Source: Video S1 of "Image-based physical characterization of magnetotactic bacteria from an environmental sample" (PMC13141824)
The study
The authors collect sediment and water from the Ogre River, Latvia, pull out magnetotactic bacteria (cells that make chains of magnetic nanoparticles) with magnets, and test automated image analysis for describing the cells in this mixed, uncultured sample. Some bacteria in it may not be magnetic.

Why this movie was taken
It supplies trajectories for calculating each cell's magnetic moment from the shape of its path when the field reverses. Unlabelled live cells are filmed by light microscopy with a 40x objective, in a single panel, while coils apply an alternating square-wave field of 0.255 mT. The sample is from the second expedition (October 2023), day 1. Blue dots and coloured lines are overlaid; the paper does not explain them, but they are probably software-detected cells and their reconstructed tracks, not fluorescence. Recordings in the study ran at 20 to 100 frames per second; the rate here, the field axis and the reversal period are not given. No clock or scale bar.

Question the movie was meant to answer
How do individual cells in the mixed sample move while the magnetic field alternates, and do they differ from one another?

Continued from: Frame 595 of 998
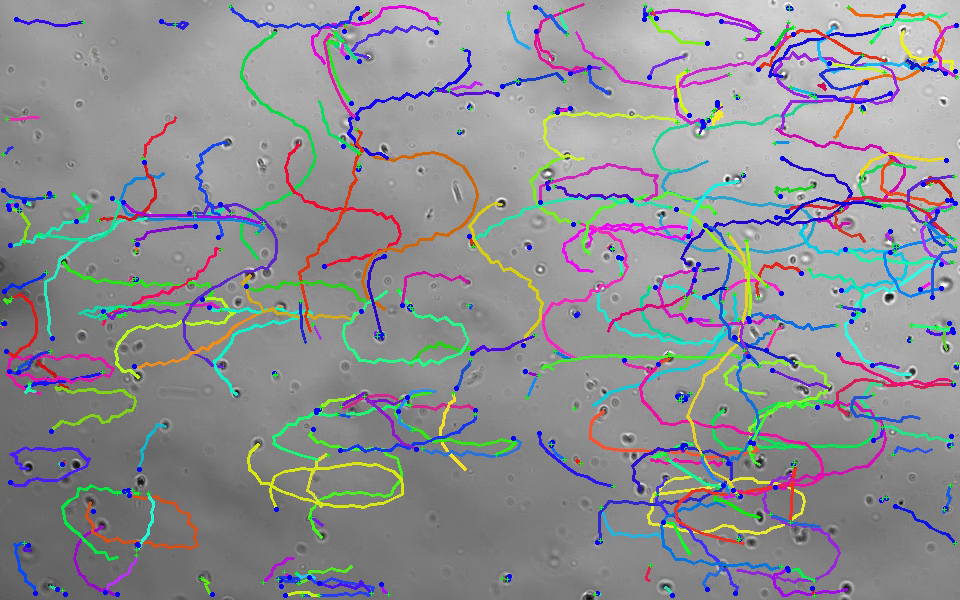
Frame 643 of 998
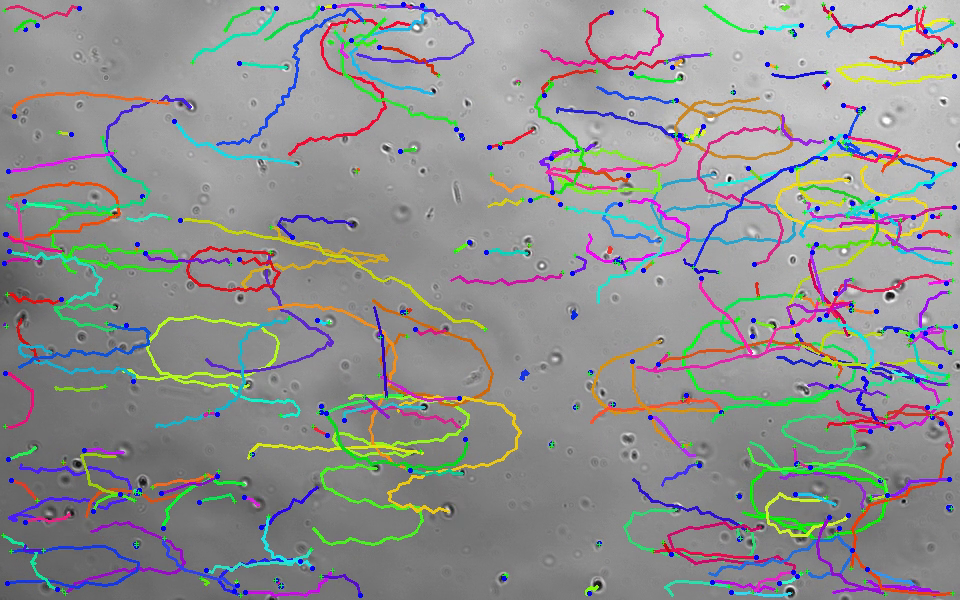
The community is still steered on the same beat, with turns near 614 and 634. On the left, two neighbouring cells closed racetracks of opposite handedness: the upper one turned clockwise at both beats, while the larger loop below turned counterclockwise near 595, 614 and 634. Each kept its turning side for several beats, which independent left-or-right choices would also produce fairly often; a steady swimming bias or nearby surface could favour one side, but these runs do not require it.

In the upper left-centre, two meandering swimmers support the graded response. Both moved across the axis, and after 614 one swung back obliquely while the other mostly carried on across. Both were bending onto the same outgoing run by 643. They felt the same field, so a smaller moment or greater rotational drag probably distinguishes the second.

One lower-left cell bent across the axis near 611–619, then apparently resumed its original heading by about 627, before the next reversal. That is out of step with magnetic steering, although a crossing track leaves identity uncertain.

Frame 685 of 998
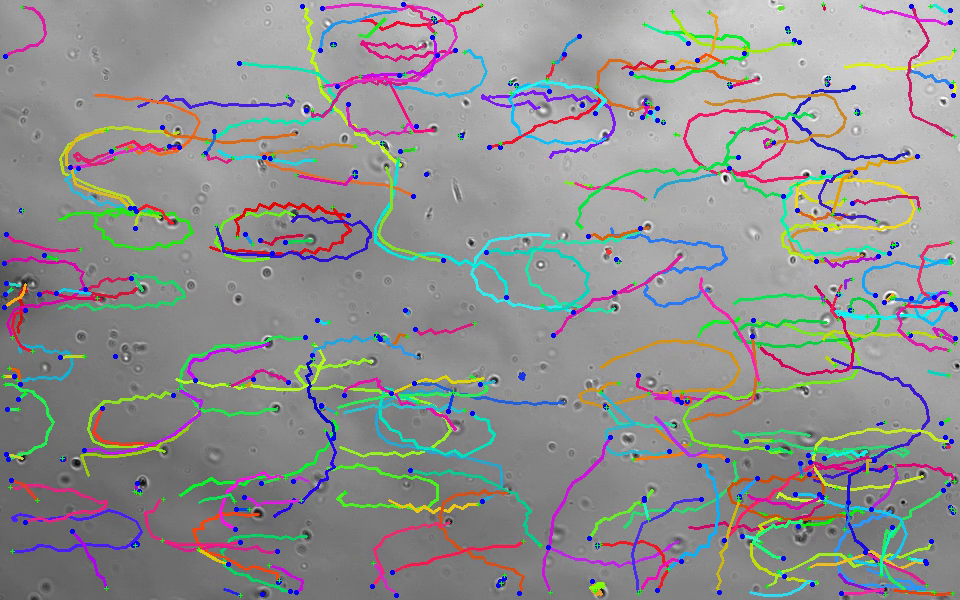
The magnetic cells keep turning on the same beat, near 654 and 674, and two left-side cells again show a strong and a weak response. One, on a broad arc, turned counterclockwise around 657, ran back by 671, turned the same way again by 678 and was outward bound at 685, nearly completing a racetrack across several identity changes.

To its right, a coarsely zigzagging swimmer instead crossed the field axis from about 643 to 664. Its heading tipped to the other side after the first beat without a U-turn, then swung onto the outgoing run by 678. It covered roughly two-thirds of the distance per frame of a looping neighbour, so high speed does not explain its poor alignment; a small moment or high rotational drag is likelier, although swimming partly out of the focal plane would also shorten its apparent run. At a given moment and drag, speed enlarges a turn's arc but should not lengthen its duration.

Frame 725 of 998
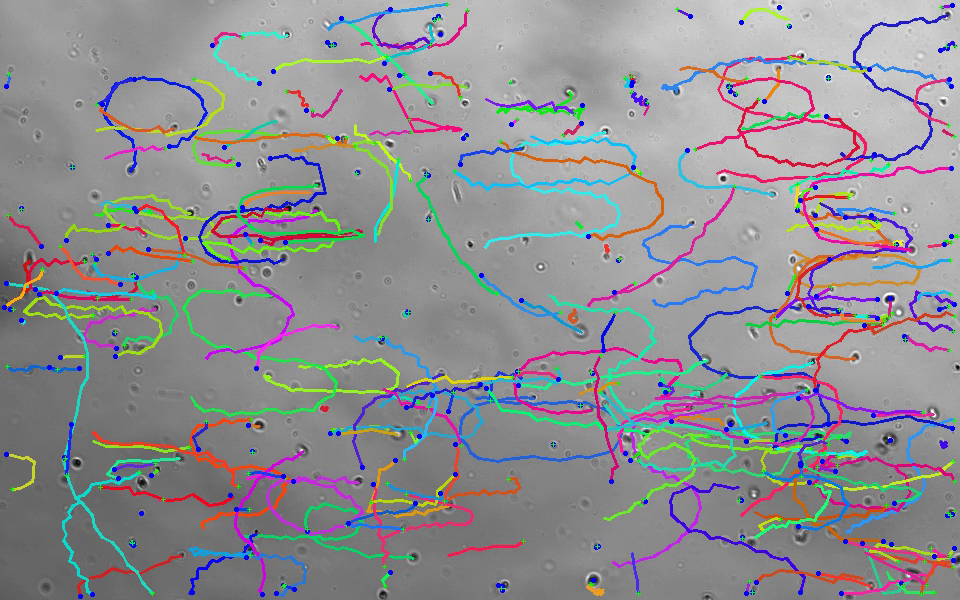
The steered cells kept turning near 694 and 714. On the left, one coarsely zigzagging swimmer turned counterclockwise at both beats, nearly retracing a compact racetrack. To its right, one cell turned counterclockwise around 694–698 and another clockwise around 714–718, again showing shared timing with individual turning sides.

A fast, weak responder stands out among them. Near the left margin, a cell crossed the field axis from about 688 to 715 without a U-turn, its heading tipping slightly to one side and then the other on a smooth path. It covered about 1.7 times the typical distance per frame. Its track changes identity midway, but a body leads it on both sides of the change. Around 705–712 a second cell crossed its path travelling the opposite way, then swung onto the outgoing run by 725. Opposed crossings argue against bulk flow and favour self-propulsion, probably with weak magnetic alignment in the first cell.

Near the centre, another smooth swimmer ran obliquely across the axis through both beats with only shallow bends, at an ordinary to slow pace. Poor steering therefore occurs in both fast and slow swimmers.

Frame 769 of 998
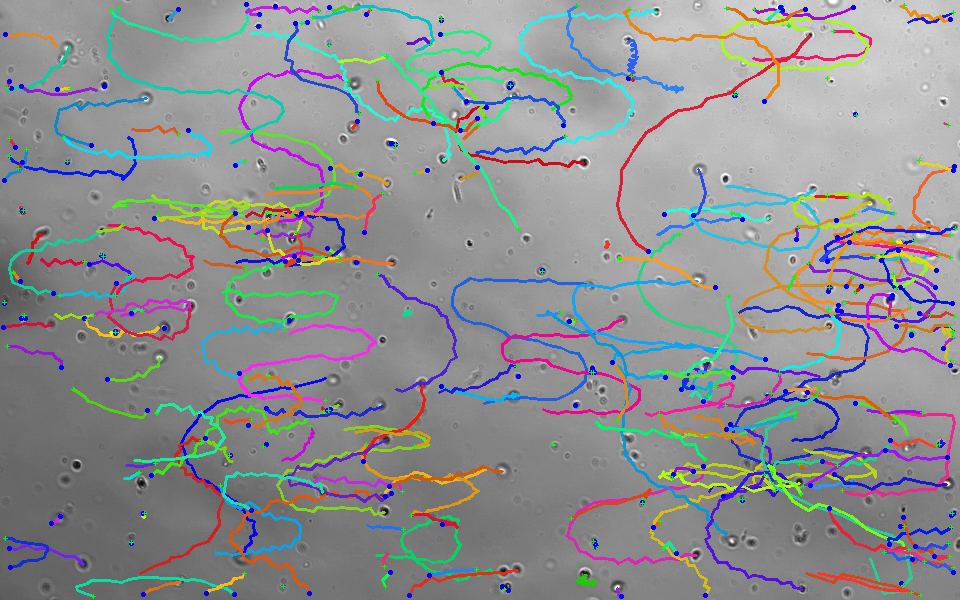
The magnetic cells obeyed two more beats, near 734 and 754, and neighbours again differed in side and in how fully they turned. On the left, one cell turned clockwise around 730–740, ran back antiparallel, then turned clockwise again around 748–757, tracing a racetrack. The cell just below it also turned clockwise on the first beat, but turned counterclockwise from about 749, so it drifted as a serpentine. The clockwise path beginning beside it at 745 belongs to a different, larger-looking body, which had turned counterclockwise on the first beat. Just above this group, a looping cell turned counterclockwise on the first beat, so turning side remains individual.

Below this group, a swimmer crossed the axis from about 732 to 754, tipping first toward the incoming side, then swinging onto the outgoing run by 762. That looks like weak alignment, though a second track overlaps its path.

The clearest weak responder is right of centre, where a smooth swimmer crossed the axis from about 743 to 769, bending around 754 but never fully aligning. It covered about one and a half times the distance per frame of the left-hand loopers. Speed alone should widen its arc rather than leave its turn unfinished, so a smaller moment or greater rotational drag is probably needed too.

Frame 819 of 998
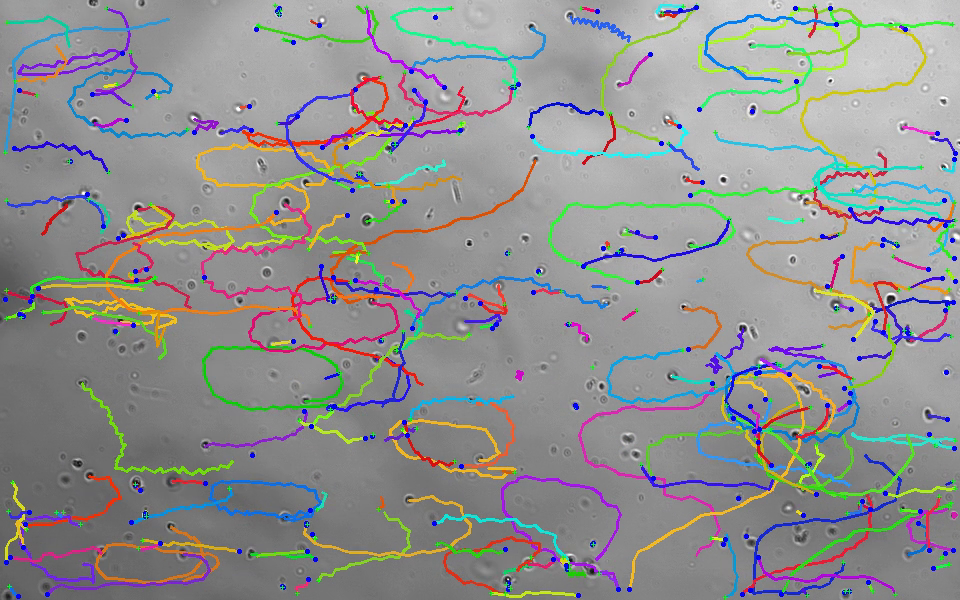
The steered cells kept turning near 774, 794 and 814, on the same beat. Above centre, one swimmer turned counterclockwise at all three, apparently continuing across identity changes. On the left, a smooth swimmer turned clockwise around 794 and again by 811–819, closing a racetrack. Just above that loop, another cell bent counterclockwise after 774, then broadly clockwise around 790–802, a serpentine. So both persistence and switching of turning side still occur among neighbours.

A coarsely zigzagging cell below the left-hand racetrack responded only partly. It ran along the axis until about 794, bent sharply across it, then kept crossing until 819, leaning toward its old heading instead of swimming back. It covered less distance per frame than the racetrack cell, so speed is a poor explanation. A small moment or high drag is likelier, though a spontaneous reorientation could also explain so sharp a bend. Coarse zigzag therefore accompanies both compact loops and poor steering, so a cell's gait alone does not predict its magnetic response.

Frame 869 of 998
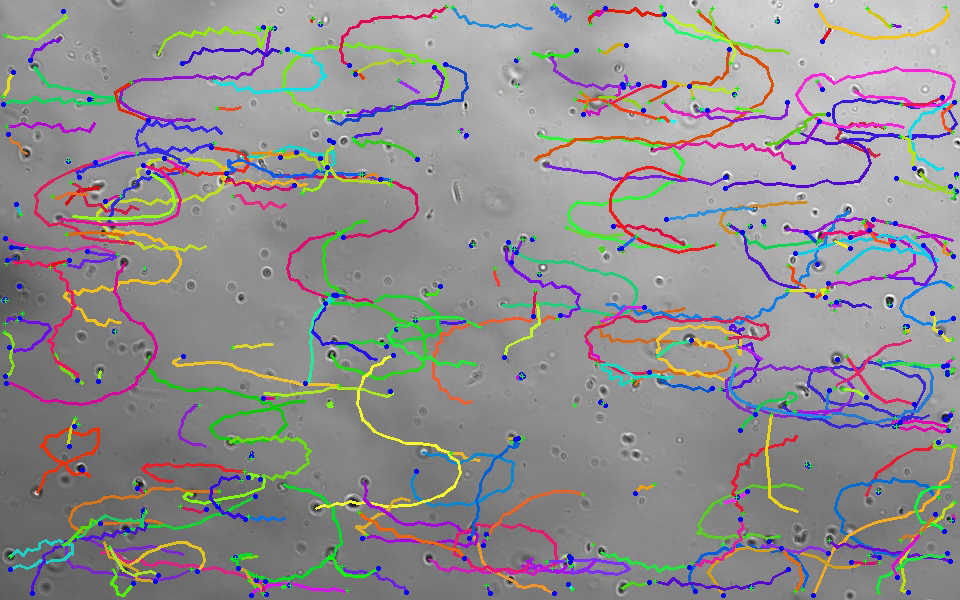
The magnetic cells kept answering the field, but poor alignment did not stop some from eventually rejoining the axis. The coarsely zigzagging left-side cell went on crossing the axis until about 844, apparently under a new track identity, then swung onto its original heading by 852–861, when a looping neighbour was swimming the same way. It thus passed most of a field cycle without a U-turn, yet it did eventually align. That supports weak steering over lack of response, although a spontaneous reorientation could have helped.

A smooth swimmer close by turned counterclockwise from about 844 to 861, then bent back by 869 before finishing its U-turn, as if the next reversal had interrupted a slow turn. The smooth cell left of centre managed both broad turns, counterclockwise around 830–840 and clockwise around 848–858, drifting as a wide serpentine.

The left-side cell that had closed a clockwise racetrack turned counterclockwise around 836 and again near 848, so even a steady looper can switch side.

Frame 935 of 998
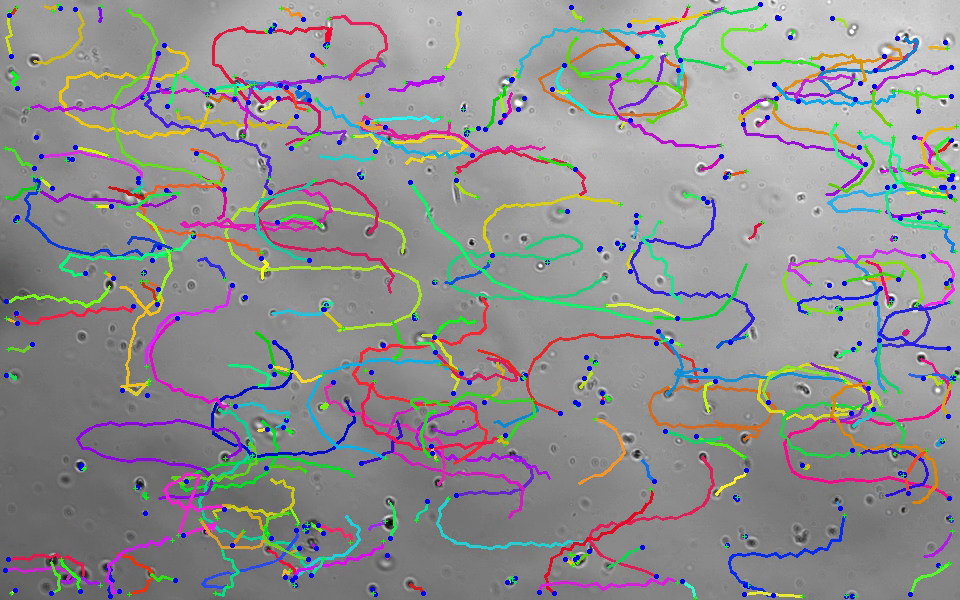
The steered cells obeyed further reversals near 894, 914 and 934, and neighbours on the lower left show side choice both changing and persisting. One smooth swimmer turned clockwise around 891–902, then counterclockwise near 914, and was bending counterclockwise again by 935, so it switched from a serpentine to a loop. Just below it, a second cell turned clockwise near 913 and again by 935, nearly completing a racetrack. These two turned opposite ways on the same beats, as a common field signal with individual turning sides would produce.

Above the racetrack, a third swimmer swept a broad counterclockwise arc from about 902 to 924. It covered no more distance per frame than the racetrack cell, so slower alignment from a smaller moment or greater drag is likelier than high speed, although a second track overlaps part of its path.

To its left, a cell moved across the axis around 902–913, but the sharp triangle ending that track is probably a jump between bodies, so its magnetic response stays open.

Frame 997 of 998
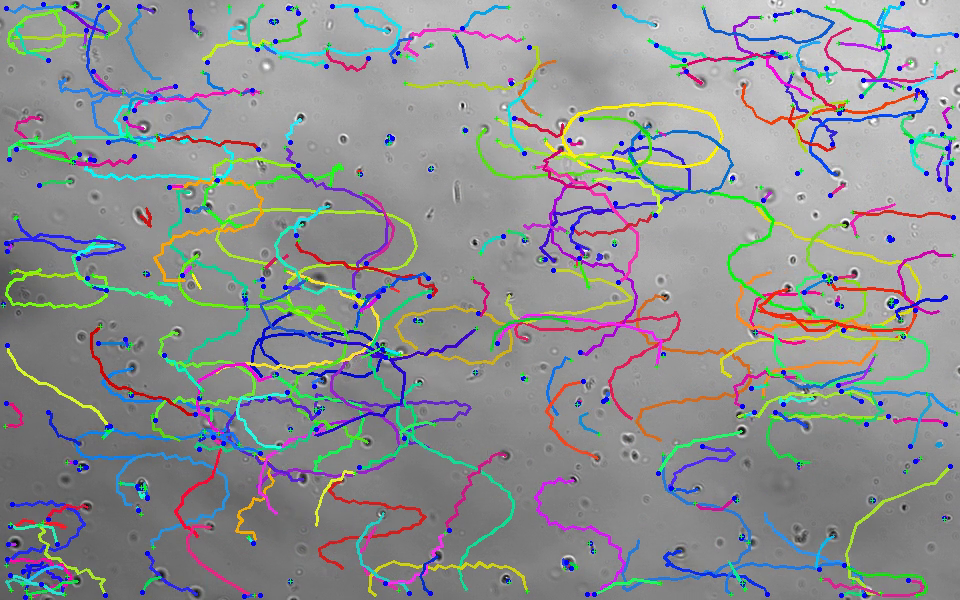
As the movie ends, the magnetic cells are still turning on the beat, near 954, 974 and 994. On the lower left, a smooth swimmer turned clockwise around 945–956, ran back, then turned clockwise again by about 987, nearly closing a broad loop. Above centre, another apparently completed a racetrack in the same sense.

A coarsely zigzagging cell left of centre shows graded steering instead. From about 945 to 987 it kept crossing the axis, slanting one way until about 966 and the other way by 976, without swimming fully back. Bends on successive beats favour a weak magnetic response over none. A clump nearby stayed put throughout, so flow is unlikely to explain that drift.

Over the movie, cells thus share timing but differ in turning side and in how completely they align, probably through different moments and drag. With joined track identities and no scale, moments cannot be assigned here by eye.

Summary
Magnetotactic cells combine self-propulsion with a passive compass. Flagella supply the thrust, while in known species chained magnetosomes let a field turn the body. Here swimmers ran along one shared axis, nearly all in the same direction during each half-cycle, so most share a polarity. The population swung through mid-turn every 20 frames from about frame 14 to 994, so a full field cycle lasts about 40 frames; the field itself probably flips a few frames before each mid-turn. The field sets when cells turn, but each cell's side is individual. Turning the same way closed racetrack loops (252–281), whereas alternating sides gave drifting serpentines (334–354). Opposite turns on the same beat (169–176, 374–394) fit small tilts tipping each cell out of alignment.

Turns ranged from hairpins (530–535) to near-circles filling most of a cycle (by 321) and cross-axis swimming with shallow bends (551–595, 945–987). Other bodies scarcely travelled. The population never lost its response.

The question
The movie answers partly. Most tracked swimmers reverse on a common beat, and cells differ strongly in turn width, turning side and completeness of alignment. About three-fifths of the turns that could be measured exceeded 120 degrees around a beat, and about one-sixth stayed below 60. In the companion static-field recording from day 1, paths are mostly long straight runs along the same axis, so the regular turning here is field-driven.

Poorly steered cells are not one kind. One cell of ordinary speed apparently passed the beats near 414, 434, 454 and 474 without a lasting U-turn, so it may be non-magnetic. Others were ordinary or slow, often zigzagging (643–685, 794–861). A few smooth swimmers covered about 1.7 to 1.8 times the typical distance per frame and bent only partly (149–177, 433–449, 688–715, 743–769). Speed widens a turn but should not leave it unfinished, so smaller moments or greater drag are likely in both groups. Joined track identities, differing depths, and the missing scale and frame rate prevent assigning moments or counting non-magnetic cells.

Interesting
First, turning side looks close to random from one beat to the next: of 123 successive turns that could be paired, 57 kept side and 66 switched. In cultured Magnetospirillum, too, each U-turn goes randomly left or right (PMC3861366). Runs such as 454–503 may therefore be chance. A slight clockwise excess (284 against 224) and a small net drift of swimmers to one side of the axis remain, while resting bodies did not drift. A weak transverse stray field, chiral swimming or a nearby surface could cause this; I am unsure which. Cancelling the stray field and tracking turns at known distances from the glass would test it.

Second, the few fast, smooth, poorly steered swimmers may be a distinct cell type in this magnet-enriched sample, perhaps larger or with different flagella and fewer magnetosomes. I am confident of their speed, but not the cause. Higher-magnification imaging, then electron microscopy of the same cells, could identify them.

Third, coarse zigzag accompanied both compact loops (694–725) and poor steering (774–819), so gait alone does not predict magnetic response. I am moderately sure, since localisation error contributes. One zigzagging cell bent sharply across the axis before rejoining it (794–861); partial chains, high drag or active reorientation could explain this. Zero-field and stronger-field recordings would discriminate.

